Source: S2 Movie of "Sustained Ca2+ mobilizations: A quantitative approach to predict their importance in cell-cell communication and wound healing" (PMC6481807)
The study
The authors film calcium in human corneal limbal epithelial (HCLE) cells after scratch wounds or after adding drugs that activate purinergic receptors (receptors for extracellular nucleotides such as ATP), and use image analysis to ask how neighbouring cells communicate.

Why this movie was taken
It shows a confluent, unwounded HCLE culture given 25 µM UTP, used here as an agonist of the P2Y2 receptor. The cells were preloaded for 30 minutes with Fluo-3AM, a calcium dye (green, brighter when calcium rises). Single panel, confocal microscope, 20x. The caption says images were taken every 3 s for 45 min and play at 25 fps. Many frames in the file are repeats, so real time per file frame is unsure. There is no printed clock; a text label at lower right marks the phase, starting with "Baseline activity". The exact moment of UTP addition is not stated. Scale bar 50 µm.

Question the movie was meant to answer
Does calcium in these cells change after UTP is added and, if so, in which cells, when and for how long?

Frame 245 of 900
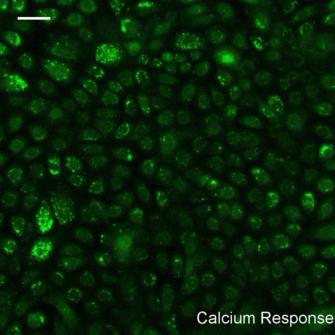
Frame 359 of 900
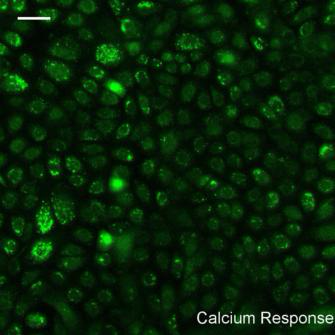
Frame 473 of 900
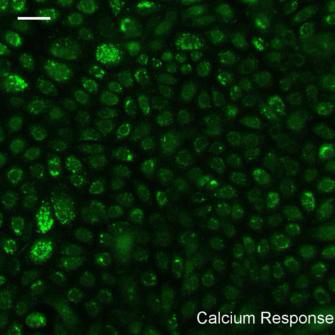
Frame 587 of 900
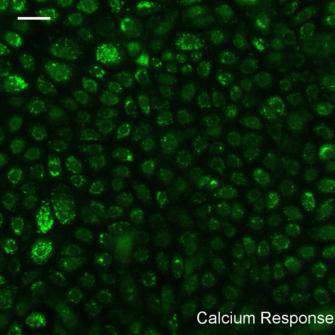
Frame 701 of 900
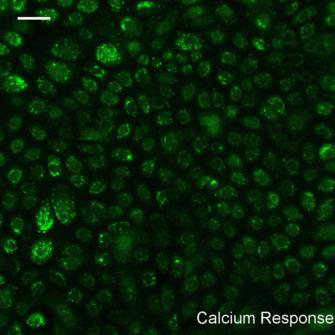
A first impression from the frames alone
After the shared response, calcium travels as short local waves whose starting cell and route change. Frames and notes show ordered neighbour-to-neighbour firing at roughly 1.5–3 µm/s (if 3 s per frame), in groups that die within a few cell rows. The lower-right group is started by different members, the order near the triangular cell reverses, and the right-edge leader sometimes recruits nobody. A fixed wiring or one trigger cell would not do this. Inference: each cell's recovery state at the moment of arrival decides whether and which way calcium spreads. A released-ATP carrier is plausible but not reported by this dye.

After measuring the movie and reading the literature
Short calcium waves; just-fired cells rarely join
In one film, small groups of corneal cells pass calcium to one another in short waves whose starting cell changes; a cell that has just fired almost never joins for about two minutes, but this explains few of the cells that fail to join and does not predict which cell leads.

No drug or junction block was applied here, so what carries the signal is untested, and the main result rests on one field.

The waves are real. After the shared calcium rise, neighbours fired within 30 s of each other 167 times, against at most 96 under any shuffle, at every threshold tried. Most firings stay alone: 112 of 152 groupings are single events. In the 17 larger waves calcium spread a median of 76 um at about 2.8 um/s. Lag grows with distance from the first cell (0 of 2000 shuffles as strong), but two stricter order tests were null. Outward, branching spread fits better than single-file chains.

The start changes. Cell 123 led three lower-right waves and cell 194 four. Beside the triangular cell the order reversed once in four co-firings. Across the field 12 of 32 repeated pairs reversed, yet order was more fixed than chance (0.84 versus 0.71): routes are biased, not free.

Recovery acts as a gate. When a different wave reached a cell 24-120 s after its own spike, it was recruited in 1 of 53 cases (29 cells); later, in roughly a third to nearly half. Only 1 of 175 intervals was under 72 s, though the same detector finds 14 of 340 in S3. Past two minutes a firing neighbour raised the chance about tenfold and more rest added nothing.

But recovery does not settle whether and which way calcium goes. Only 47 of 650 failures were cells within two minutes of a spike, and the longer-rested cell led 35 of 62 times. Interior cell 84 fired alone in 6 of 10 firings beside rested neighbours that later followed it. Intrinsic activity as leader-maker is only weakly supported. Recruitment seemed to rise late (27/133 to 94/232), but a per-frame test was null (p=0.31) and S3 went the other way.

The label reads 'BzATP Added', S3's reads 'UTP Added', and Fig 2B agrees with the labels: captions are probably swapped. S3 shows weaker coupling and no recruitment effect; wounded S1 shows coupling.

The paper already reports travelling clusters, later intensification and pannexin dependence; apyrase quenches the ATP response. Later corneal work describes repeated initiation within groups, and fly work proposes refractory, heterogeneous cells. What is new is the wave-by-wave count and the gate's size: a new case of a known kind.

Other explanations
1. Recovery alone decides spread and route (first reader): 1/53 recruitment in refractory cells for; 47/650 failures, 35/62 leaders and S3 against. 0.12.
2. Chance coincidence of independent oscillators: 167 pairs vs shuffle max 96. <0.02.
3. Shared regional excitability without transmission: two of the order tests were null, but lag grows with distance (r=0.44, 0/2000). 0.15.
4. Strictly fixed wiring or one trigger cell: 23 first cells in 40 waves, 12/32 pairs reverse; yet a partial order preference is real. Strict form 0.03.
5. Splice, drift, light bleed or detector dead time: no repeats or drift; seconds-long lags; short intervals detected in S3. 0.03.
6. Carrier, untested here: the paper reports 10Panx lowers BzATP event probability (Fig 6), apyrase quenches the ATP-evoked response (Fig 1C) and alpha-GA leaves event probability unchanged (Fig 5C). Fig 5's caption names no agonist and its control trace looks like the UTP type, so junctions are not excluded for BzATP. ATP relay is favoured by inference.

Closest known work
Nearest: PMC6481807 (source, opened): same data; travelling clusters, later intensification, P2X7/pannexin dependence. Left as new: per-wave order and initiators, and the about 2-min recruitment gate with its 7% share of failures.
PMC10778404 (opened, passages): later corneal work; initiation and propagation repeat within the same groups of 3-6 cells, late response disordered. No receiver-state test in the passages read.
PMC9117764 (opened, passages): ex vivo limbal cells fire about every 20 min and recruit a formerly silent neighbour.
PMC5317010 (opened, passages): Drosophila disc waves, stochastic and deterministic features; proposes refractoriness and cell heterogeneity shape waves. Same principle, larger waves.
PMC6312409 (opened, passages): cochlear waves start and stop at varying positions; slow type uses gap junctions.
PMC10750190 (opened, passages): NRK monolayer waves moving back and forth.
PMC2098868 (abstract only): retinal waves from activity-dependent refractory periods.

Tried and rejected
Longest-rested cell leads: 35/62. Consecutive-cell step and all-pair lag-distance: null. Activity picks the leader: weak, inside 99% shuffle range. Late rise in coupling: mixed, per-frame test p=0.31, reversed in S3. Gating of recruitment in S3: within-receiver test 0.168 against null [-0.188, 0.180]. AUC 0.65 for time since last spike; adding activity, amplitude or distance did not help. Straggler explanation of the gate: rejected, 1/53 with other-wave challenges. A field-wide pause (117 file frames without onset after about frame 397) was noted, not pursued.

